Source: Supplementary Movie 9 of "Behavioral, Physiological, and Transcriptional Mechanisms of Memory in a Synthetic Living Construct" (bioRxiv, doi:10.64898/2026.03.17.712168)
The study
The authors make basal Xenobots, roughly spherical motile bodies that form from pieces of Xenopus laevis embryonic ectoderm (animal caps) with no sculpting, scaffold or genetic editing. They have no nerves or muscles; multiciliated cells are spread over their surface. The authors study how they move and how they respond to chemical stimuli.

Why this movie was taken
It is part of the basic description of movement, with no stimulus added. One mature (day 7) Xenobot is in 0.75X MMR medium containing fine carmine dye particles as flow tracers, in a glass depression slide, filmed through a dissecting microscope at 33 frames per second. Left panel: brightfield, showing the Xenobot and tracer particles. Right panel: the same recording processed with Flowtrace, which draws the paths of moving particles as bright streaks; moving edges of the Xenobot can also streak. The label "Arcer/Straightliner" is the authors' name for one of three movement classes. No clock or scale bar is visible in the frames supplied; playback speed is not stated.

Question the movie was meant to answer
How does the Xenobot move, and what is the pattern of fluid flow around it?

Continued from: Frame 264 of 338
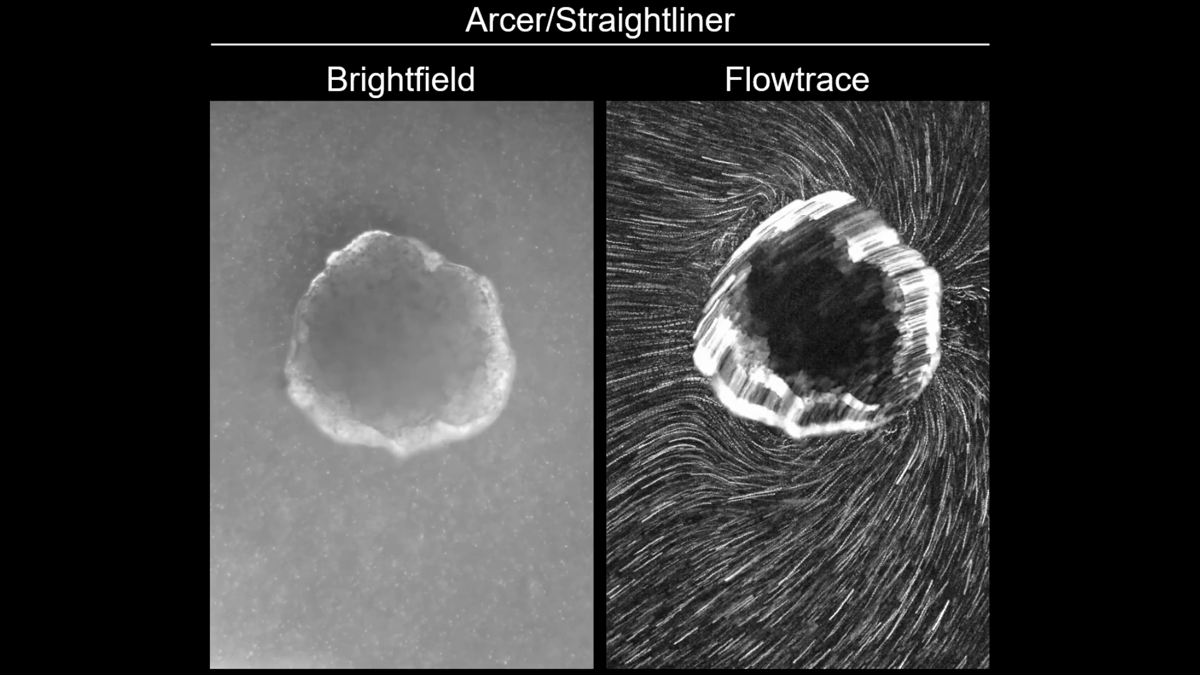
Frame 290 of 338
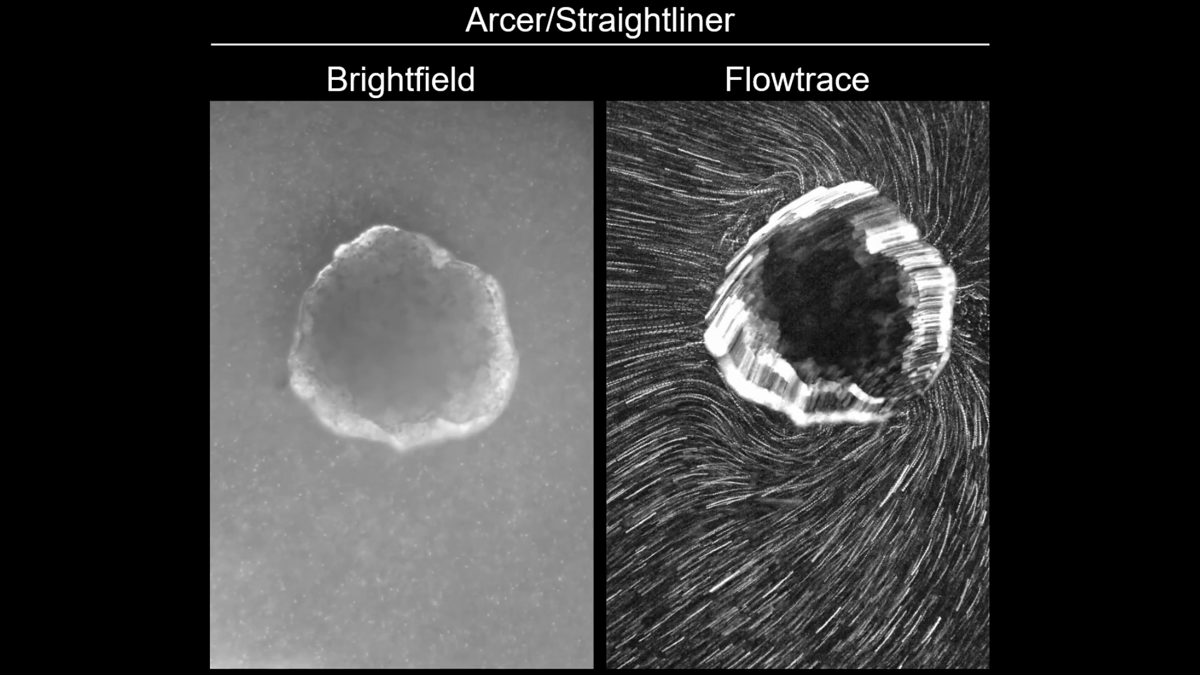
The Xenobot keeps swimming notch-first along its clockwise arc, and it has slowed further, to about half its earlier pace. It travels under 3% of a body diameter while rotating by roughly 2 degrees. Allowing for the interval's length, turning has weakened much less than swimming, so the radius is only about 0.6 diameters.

In viscous flow, an even drop in ciliary output would slow gliding and turning together and leave the arc unchanged. The tighter arc argues against that, and so do the tracers, which still move round the body at roughly 90% of their early speed, with the outer rear jet undiminished. The cilia are therefore pumping nearly as much fluid while moving the body half as far. A changed balance among opposing thrusts, or extra drag from a nearby surface, could do this; no contact is visible.

The flow layout holds: hooked paths stay with the outer front flank, rear bends follow the body, and the nearly still patch remains close against the inner flank.

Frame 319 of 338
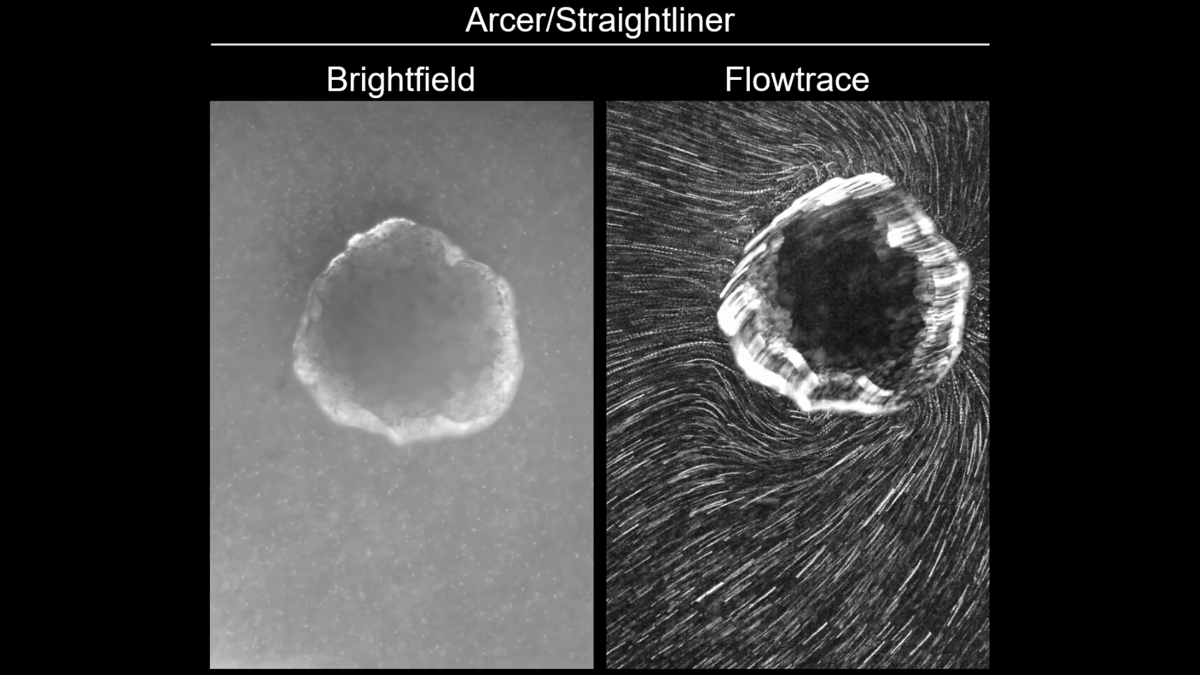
The Xenobot keeps swimming notch-first along its clockwise arc, and its turn strengthens while its pace starts low and then picks up. Over the interval it travels about 4% of a body diameter, much of it sideways relative to its original direction, and rotates by about 5 degrees, one of its fastest turning rates. The radius falls to about half a diameter, the tightest so far. The outer flank moves forward while the inner flank hardly does, as expected when rotation dominates.

Slow swimming with fast turning again excludes a simple fall in ciliary output, and tracers near the body still move at about their usual speed. A more lopsided balance of thrust, or a change in drag near the glass, would fit.

The lobes and the overall flow layout persist, so the drive still appears fixed to the tissue: the outer rear jet has swung round with the body, and the nearly still patch remains off the inner flank. Flowtrace's narrower smears cannot be used to time this, because that panel runs ahead of brightfield.

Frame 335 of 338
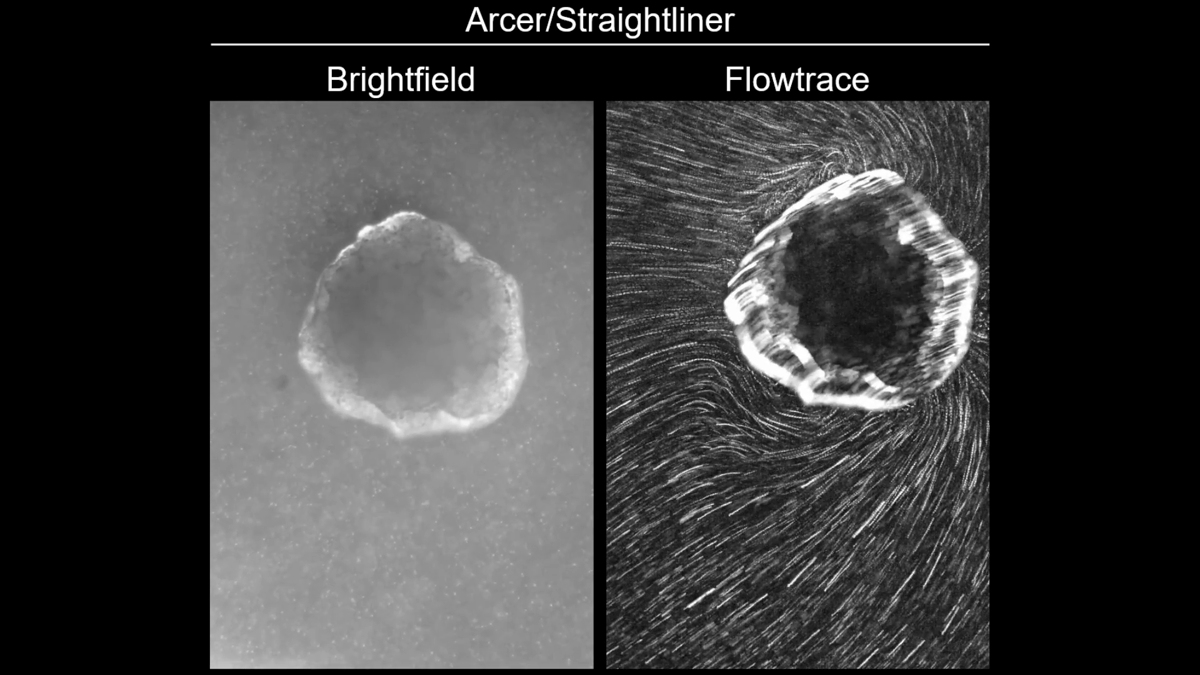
The Xenobot is still swimming along its clockwise arc and has regained its pace. In about half the usual interval it travels nearly 4% of a body diameter, as fast as at any time in the movie, while rotating by about 2.5 degrees. The earlier slowing was real, because it shows in distance along the path whatever the heading, and it was temporary. As the pace returns, the radius widens to slightly under one diameter.

Tracer speed around the body has hardly changed, so the recovery needs no surge in pumping. A shift in thrust balance or easing drag could explain it.

Adding the intervals gives a path of nearly 0.6 body diameters and a turn of 35 to 38 degrees, for a mean radius of about 0.9 diameters. Unchanged lobes and an asymmetric flow that turns with the body still fit a lopsided ciliary drive built into the tissue, with no need for steering. Brightfield tracers show flow direction, but the cilia are unresolved, so which cells set the bias remains a guess.

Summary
This Xenobot is unsculpted epidermal tissue without nerves or muscle, so its many surface multiciliated cells are the likely motor. Cilia drive fluid along the surface, and in viscous flow the reaction moves the free body. Cilia are unresolved, and real time is uncertain because playback speed is unstated.

It glides notch-first without a visible stop. From frames 1 to 335 it travels nearly 0.6 body diameters while rotating clockwise by 35 to 38°. Lobes and notch persist, so it moves almost rigidly. Rotation starts early, but the path visibly bends only from about frame 111. Pace is fairly even until about frame 230, falls to about half around frames 264–300 while turning largely continues, then recovers fully by frame 335. Tracers near the body keep roughly 90% of their early speed throughout. Flowtrace runs ahead of brightfield, so timing is taken from brightfield.

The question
The Xenobot moves by gliding along a clockwise arc with a mean radius of about 0.9 body diameters (frames 1, 111, 206, 290 and 335), although the short path cannot show whether it would close into a circle. Brightfield tracers show how fluid flows. From the front it is swept toward the outer flank; along the inner flank it runs rearward and then behind the body. It leaves fastest as a jet at the outer rear corner, about five times the early swimming speed. Beyond the inner front shoulder the fluid is nearly still. So the movie answers the question well in this plane; absolute speeds and out-of-plane motion are not given. Ciliary propulsion fits but is inferred, and one individual cannot define a movement class.

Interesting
First, travel direction, jet and still patch all swing clockwise with the body, the patch by about 25° while the tissue turns 28°. This suggests thrust fixed in the tissue, without needing steering. I am confident of the geometry, less of the cause. Mapping multiciliated cells and beat orientation after tracking, then predicting each path, would test it.

Second, swimming halves and recovers while pumping barely changes, and the arc tightens to about half a diameter before relaxing. A brief shift in the balance of opposing thrusts, or drag near the glass, could do this. The slowing is well supported, the cause is a guess. Longer tracks at known depths, with high-speed imaging of beating, would separate these.

Third, fluid moves away from the body around nearly all of its outline in this plane, so replacement fluid probably arrives from above or below. Three-dimensional particle tracking around a free Xenobot would test this, and would also show what makes the small hooked paths that come and go at the outer front flank.

